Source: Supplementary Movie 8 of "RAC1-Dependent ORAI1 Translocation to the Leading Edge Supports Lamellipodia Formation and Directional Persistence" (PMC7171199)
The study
The authors use U2OS human osteosarcoma cells to ask where ORAI1, a plasma membrane calcium channel, is located during cell migration, and whether RAC1 has any influence on it. They compare cells stably expressing Flag-tagged wild-type RAC1, a constitutively active mutant (G12V) or a dominant negative mutant (T17N).

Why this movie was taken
It is the wild-type RAC1 case of the three. The live cell also transiently expresses ORAI1-GFP (green) and mCherry-cortactin (red; cortactin is an actin regulator used as a lamellipodia marker); overlap looks yellow. Wide-field epifluorescence, single merged panel, in medium with 10% serum. The paper states one image every 3 s for 4 min; this file has 65 frames and no printed clock, so its exact duration is unsure. Scale bar 10 µm. The red circle with a cross is drawn on the image and is probably the region where fluorescence was measured over time.

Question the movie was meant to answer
How do the distribution and intensity of the two proteins at the cell border behave over time in a cell expressing wild-type RAC1?

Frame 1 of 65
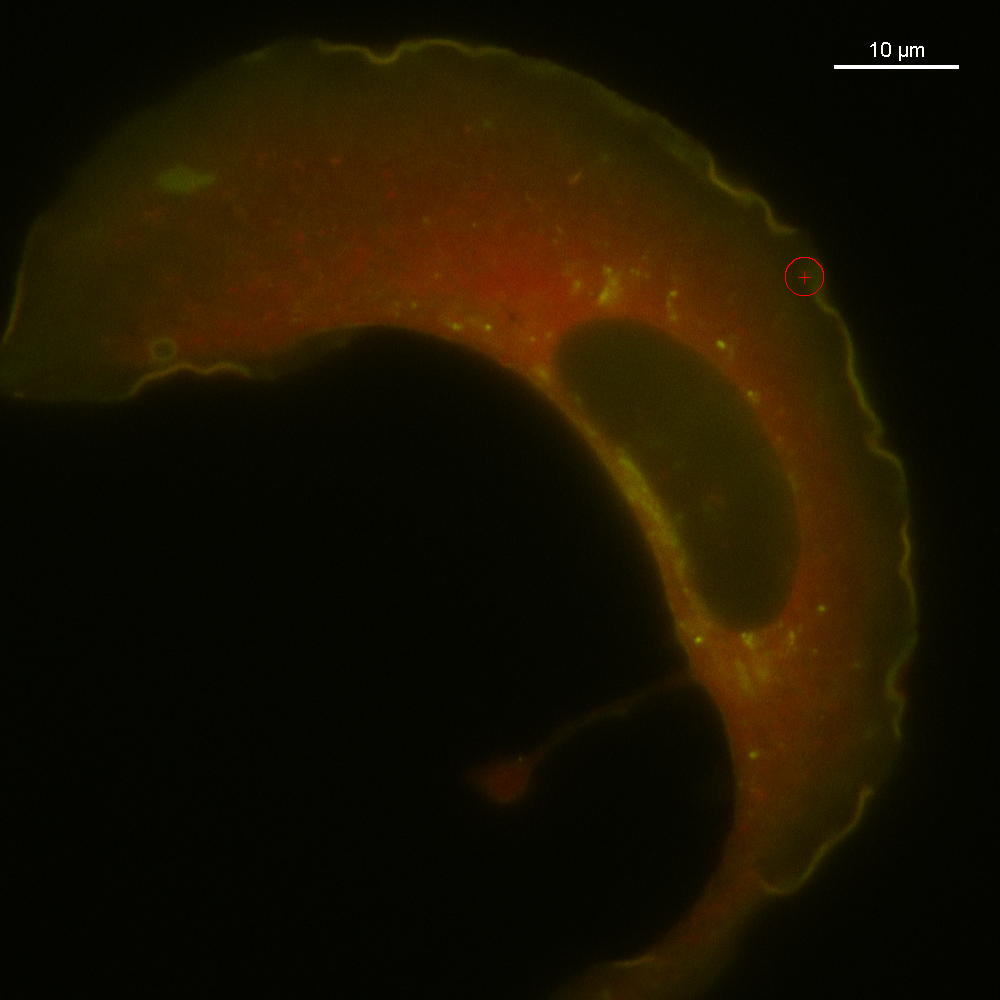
This U2OS cell is polarised like a migrating cell: a broad, thin lamella fans out along its convex side, while the nucleus sits close to a smooth, concave rear, from which a thin tether, probably a retraction fibre, still extends. In migrating cells generally, active RAC1 drives Arp2/3-dependent actin branching through the WAVE complex, and cortactin stabilises those branches, so its enrichment marks lamellipodia and ruffles. ORAI1 admits calcium when STIM1 senses that the endoplasmic reticulum is depleted. The movie asks whether ORAI1 and cortactin share the border, and how steadily, when the expressed RAC1 is wild type and can presumably still cycle on and off.

At this moment both proteins line the convex edge in thin, wavy segments separated by weaker stretches, so protrusive activity appears to be local. The marked region lies at one such gap. Short segments also occur near the two ends of the crescent, but most of the concave rear lacks them. Much cortactin remains in the cytoplasm, outside the nucleus, and ORAI1-rich puncta near the nucleus are probably secretory or endosomal compartments. Because folded membrane stacks signal in wide-field, the bright border alone cannot prove ORAI1 is concentrated there.

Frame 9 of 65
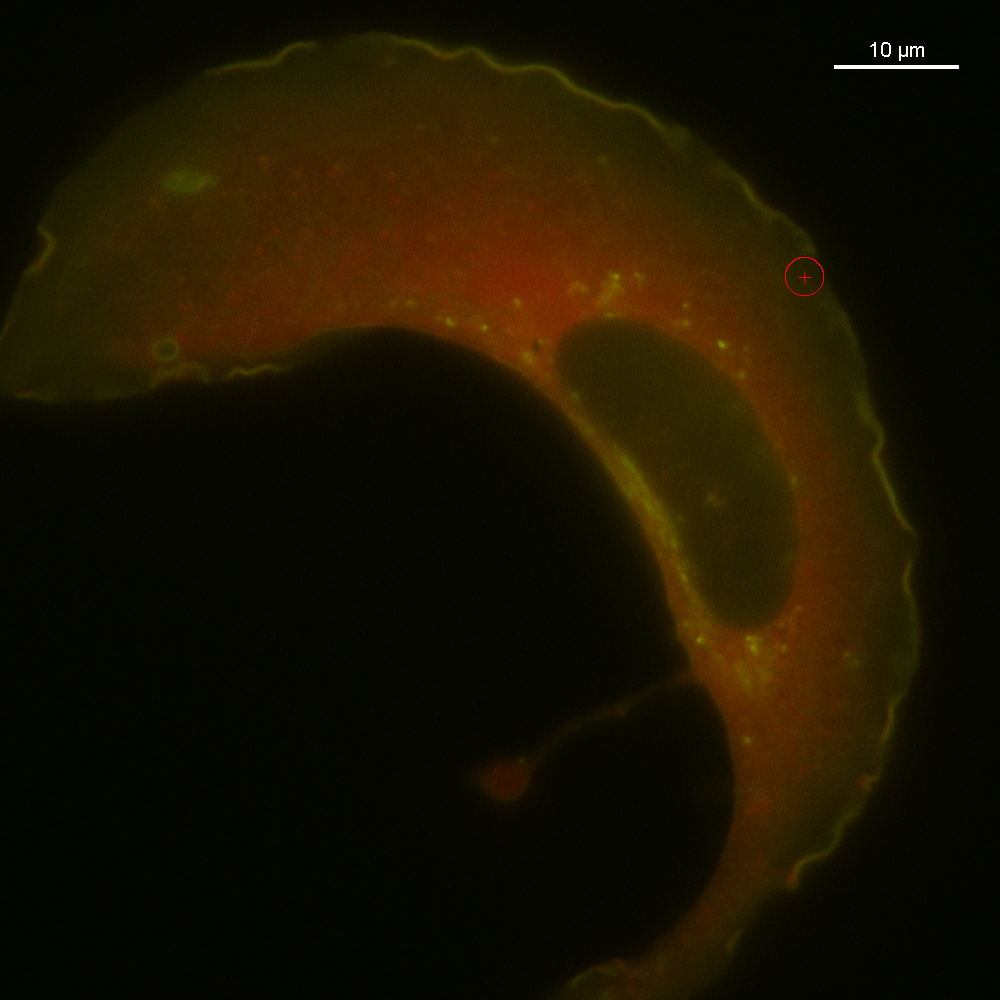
The convex edge is remodelling locally within about 24 s (if the stated 3 s interval applies), while the nucleus, the concave rear near it and the tether stay put: the cell is protruding and ruffling without visibly moving its body. Around the marked region, the margin creeps out by only about 0.2 to 0.5 µm, leaving the mark just inside the cell. Just beyond it, toward the lower end of the crescent, the sharp ORAI1 and cortactin line holds its place for about 15 s and then fades, leaving a dim margin with faint patches just inside it.

Over the same interval, the bright stretch at the top of the arc extends toward the mark, and another appears on its other side, toward the far arm. Both proteins seem to come and go together, which fits local cycles of RAC1-driven branching, though RAC1 activity is not shown. Because the margin can advance while dim, some bright segments are probably upturned folds that flatten or lie down, so fading need not mean ORAI1 has left.

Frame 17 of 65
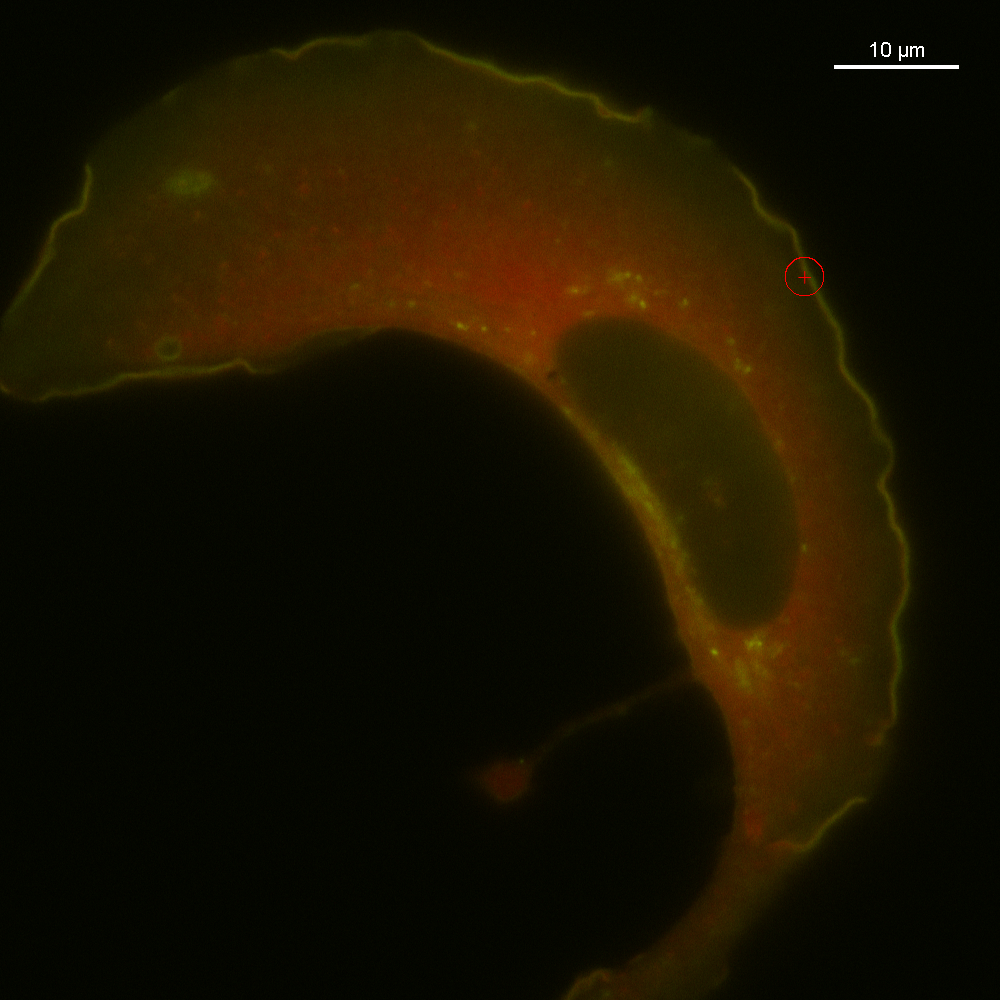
The outer lamella has switched from local advance to local withdrawal, and the withdrawing margin is where ORAI1 and cortactin sharpen together. Next to the mark, the dim margin pulls back by about 0.5 µm and now runs through the mark as a bright line. Beside and below the lower part of the nucleus, a dim bulge holds until about frame 14, then retreats by about 0.7 µm, locally more than 1 µm, and brightens within two or three frames, joining nearby segments into a nearly continuous rim. The lower fold also slides inward.

This supports the earlier fold idea: membrane that fails to stay attached probably lifts and is carried back by retrograde actin flow, stacking both labels. Real recruitment could add to this, but the fixed region would register a rise either way.

Near the base of the lower fold, where the cell narrows into its tail, a small body becomes rich in cortactin without any matching rise in ORAI1. So the two labels do not always travel together; this may be an actin knot or a dorsal fold. The nucleus and concave rear near it stay put, so these cycles produce no net migration yet.

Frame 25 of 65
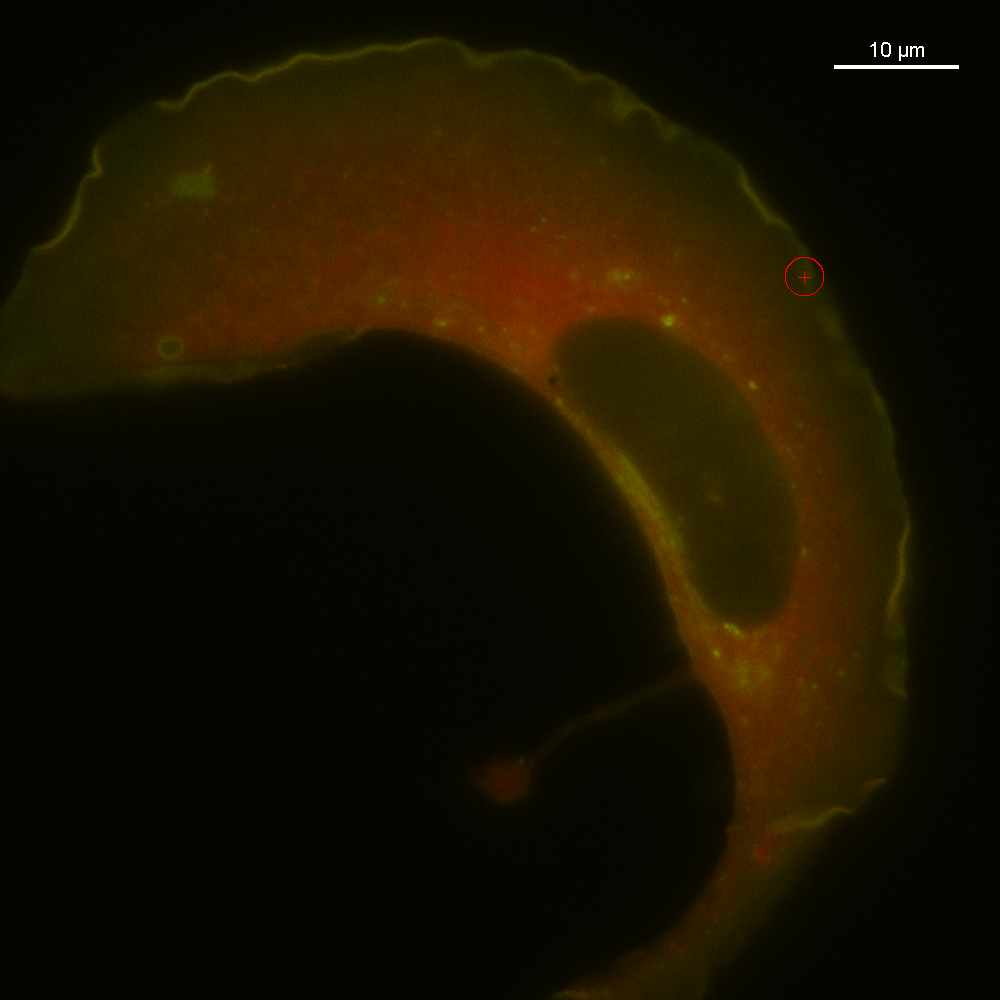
The outer lamella returns from withdrawal to protrusion, and the shared ORAI1 and cortactin rim comes apart where it does so. From the mark down past the nucleus, the rim stays almost continuous until about frame 22, then breaks within two or three frames into a short bright stretch and dim, ragged patches. Toward the lower end, a notched margin fills out by roughly 0.4 µm. The right shoulder of the top arc advances by about 1 µm, leaving small irregular patches behind the new edge, as expected if a raised fold collapses while the sheet beneath re-extends.

The rim along the concave side of the far arm fades too, while the top-arc rim lengthens toward that arm, so bleaching cannot explain the losses. Such local cycles could reflect wild-type RAC1 switching on and off, but the cell with constitutively active RAC1 in the same study also makes and breaks its rim in patches, so switching of the expressed RAC1 is not needed; adhesion and membrane tension could set the cycles. ORAI1-rich puncta shift around the nucleus, but none is seen feeding the border. The cortactin-rich, ORAI1-poor body slides about 2.5 µm toward the tail.

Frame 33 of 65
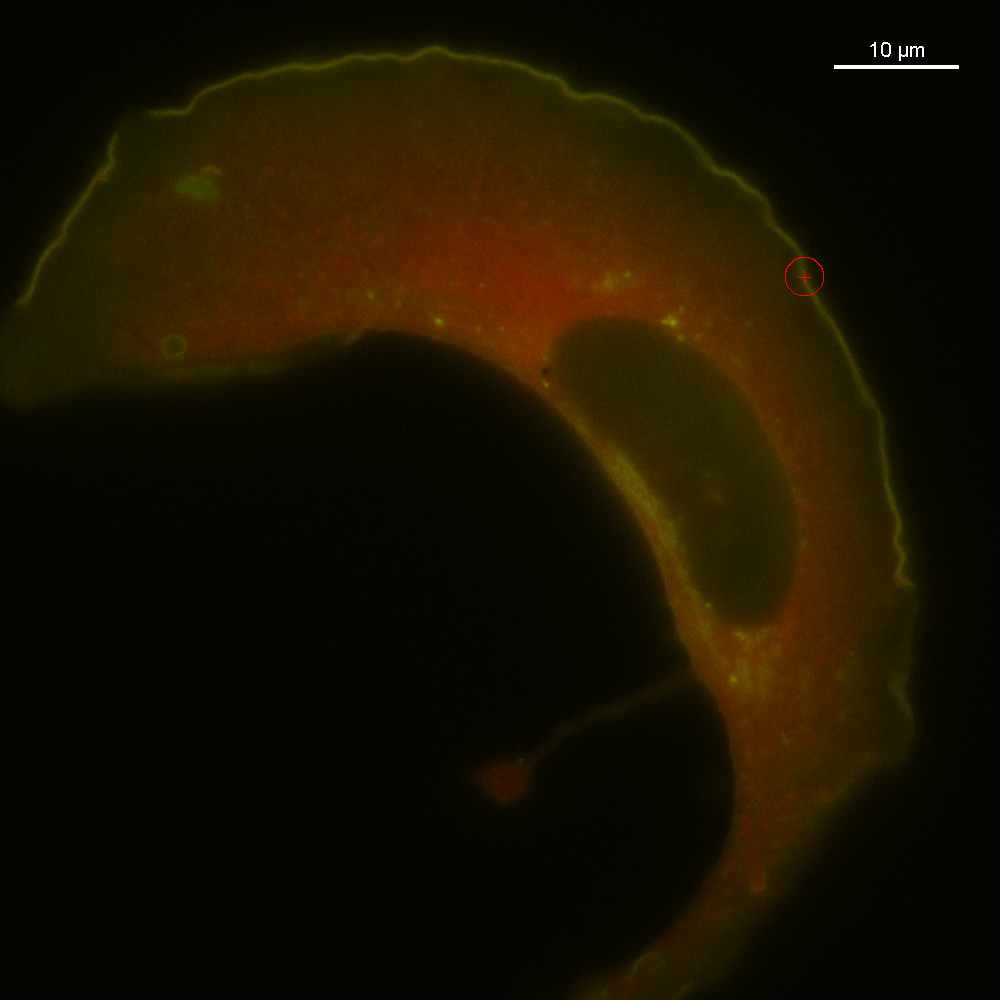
Most of the convex edge has switched into a shared withdrawal phase, so ORAI1 and cortactin now form an almost unbroken rim from the top arc, through the mark and down past most of the nucleus. About 60% of the outer margin is drawn in and only about 10% advances, by roughly 0.3 µm beside the nucleus and 0.8 µm at the right shoulder. The stretch beside the nucleus begins joining up first, and the dim gap around the mark closes between about frames 30 and 32, some 6 s. No puncta are seen moving out to the edge, so folding or stacking of membrane with its actin probably explains much of this rise, though rapid recruitment remains possible.

The far arm's rim also lengthens as its margin draws in. In contrast, the lower margin still edges outward, dim and ragged, while its sharp fold shortens and vanishes by frame 33. Neighbouring sectors can thus align over tens of micrometres, perhaps through membrane tension or contractility, while the lower sector stays out of phase.

Away from the edge, a cortactin-rich arc, with a weaker ORAI1 line, grows to about 2 µm beside the ORAI1-rich patch in the far arm, so actin is probably also assembling on an inner or dorsal membrane.

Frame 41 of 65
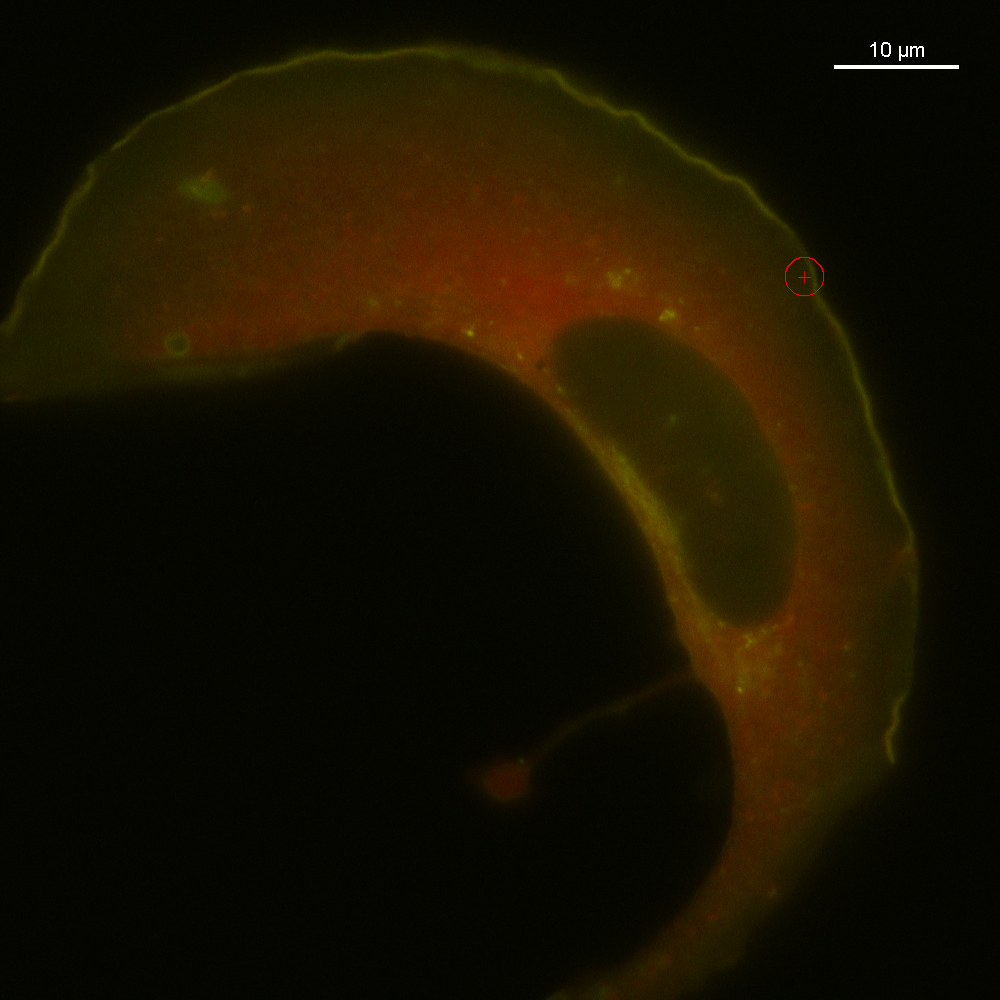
The shared withdrawal phase breaks up quickly, and the marked sector passes through a short cycle of advance and recovery. By frames 37 and 38, the ORAI1 and cortactin line at and just below the mark has faded into a diffuse margin slightly farther out. By frames 40 to 41, roughly 10 s later, a sharp line has re-formed below the mark, while the mark still sits on a weaker stretch. Loss and return of both labels that fast favours a fold flattening and rising again over slow channel delivery. The right side of the top arc also advances by about 0.5 µm and its line loosens into a diffuse band by frame 41.

The lower sector remains out of phase: its dim margin draws back by up to about 1 µm and regains a bright fold as the stretch beside the lower nucleus opens into a gap. Between the far arm and the top arc, a dim bulge draws in by about 0.6 µm and gains the rim, joining the two sides, while a notch just beside it fills outward by about 0.5 µm and its rim weakens. Both fit the link between bright rim and withdrawal, down to patches a few micrometres long.

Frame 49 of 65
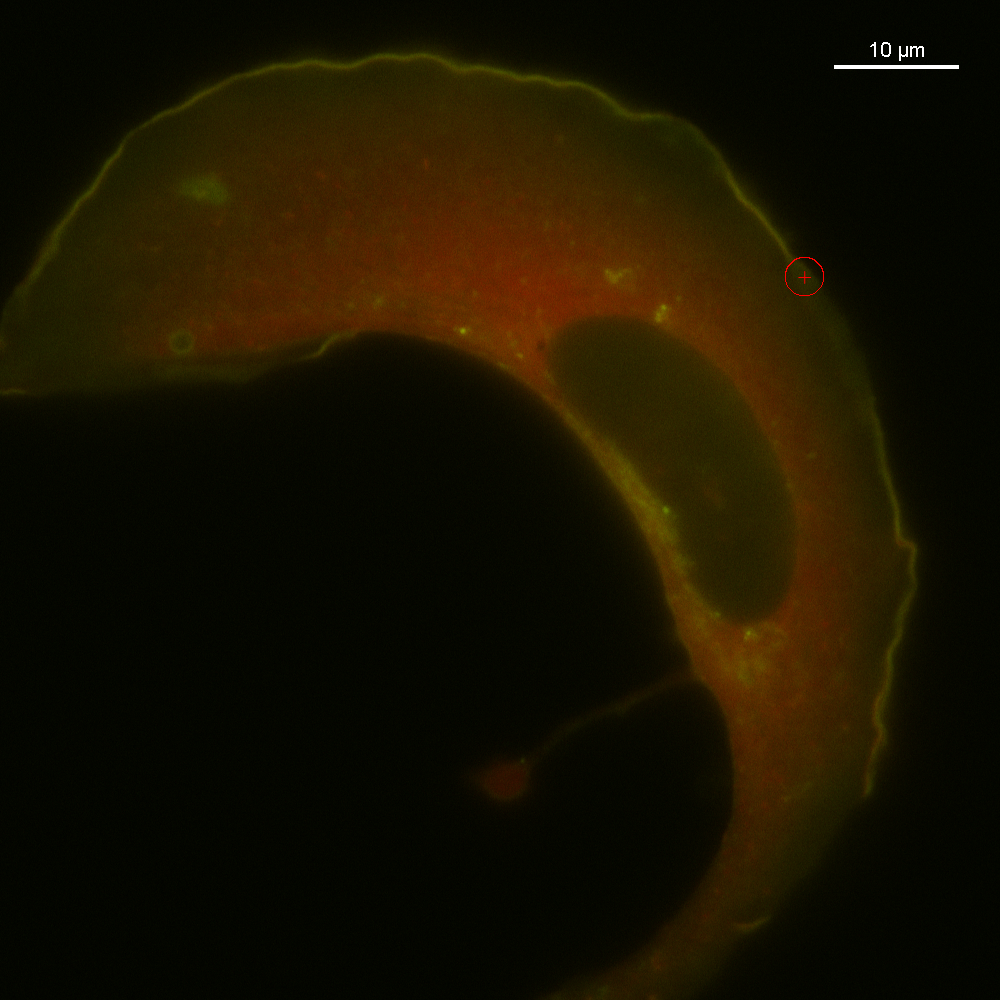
The two proteins rejoin along the outer edge, then both leave part of it within seconds, so the border pattern is switching faster than the cell moves. ORAI1 and cortactin close the weak stretch at the mark by about frame 44 and run through it until frame 46. By frame 48, some 6 s later, the rim just below the mark has collapsed into a broad, dim margin, while the sector just above it has drawn in by about 0.4 µm and stays sharp. The mark now sits at the boundary between these two states.

The right shoulder of the top arc re-extends by about 0.5 µm, locally just over 1 µm, leaving a diffuse patch behind a thin new edge. Such patches look richer in ORAI1 than the lamella behind them, but the sharp rim is too, to a similar degree, so the two labels seem to spread out of the line together rather than separate.

The lower sector withdraws by about 0.8 µm and its gap beside the nucleus closes, so it joins the rim as its neighbour opens. A short fold sharpens on the concave side, showing that the rear is not entirely inactive.

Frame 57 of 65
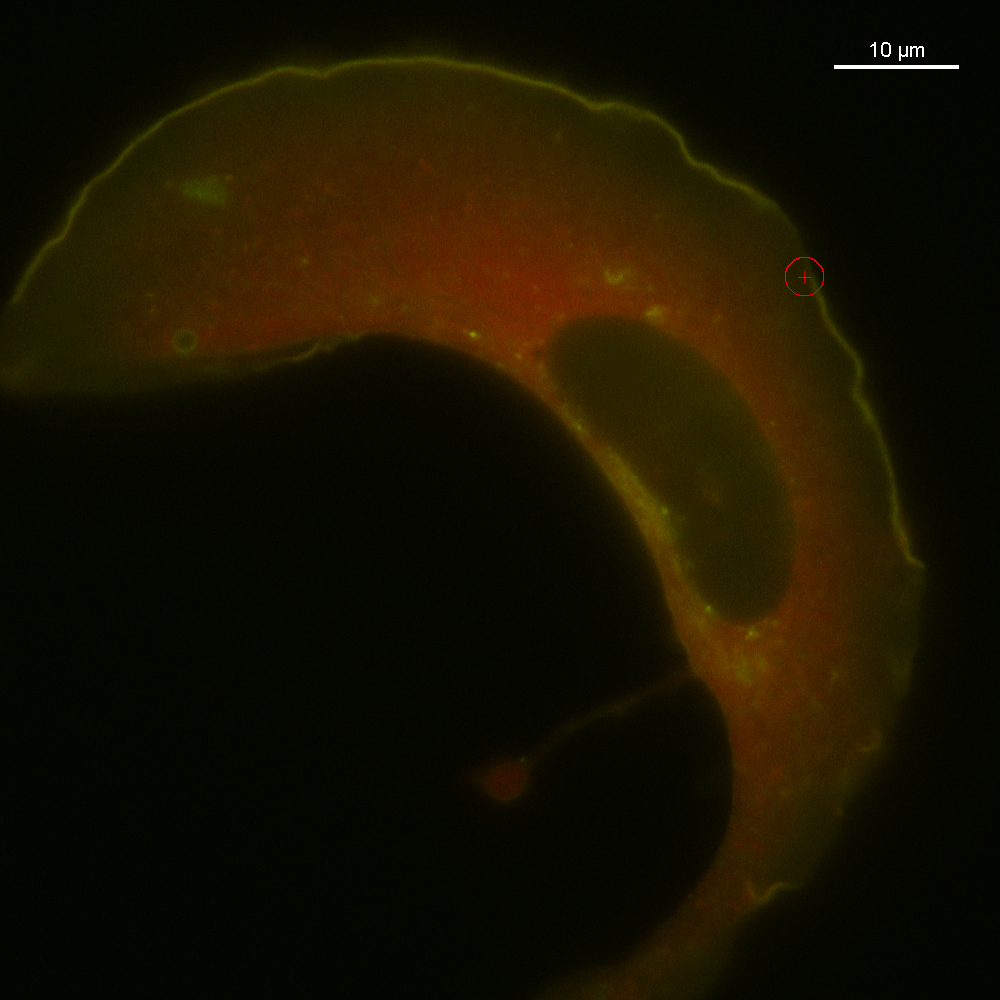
The outer edge has nearly inverted its pattern within about 24 s, with neighbouring sectors trading protrusion for withdrawal. Just above the mark, the ORAI1 and cortactin rim fades around frames 53 to 54 as the margin advances by about 0.6 µm. Just below it, the dim margin draws in by about 0.4 µm and regains a sharp, wavy rim between frames 54 and 56. The mark again sits at a boundary, now with its bright and dim sides swapped.

The right shoulder withdraws, locally by about 1 µm, and sharpens, while the sector beside the lower nucleus re-extends by about 0.7 µm, leaving irregular patches behind its dim edge. The bright stretch has effectively shifted about 10 µm along the edge toward the top arc, so the cycle may travel laterally, as protrusion waves do in other cells, although independent switching would look similar. Both labels still switch together, and the nucleus and tether barely move.

Along the top arc, a very faint sheet holding both labels starts to spread outside the sharp rim. The bright line there is therefore no longer the true margin, as expected if it is a fold standing behind a new, thin protrusion.

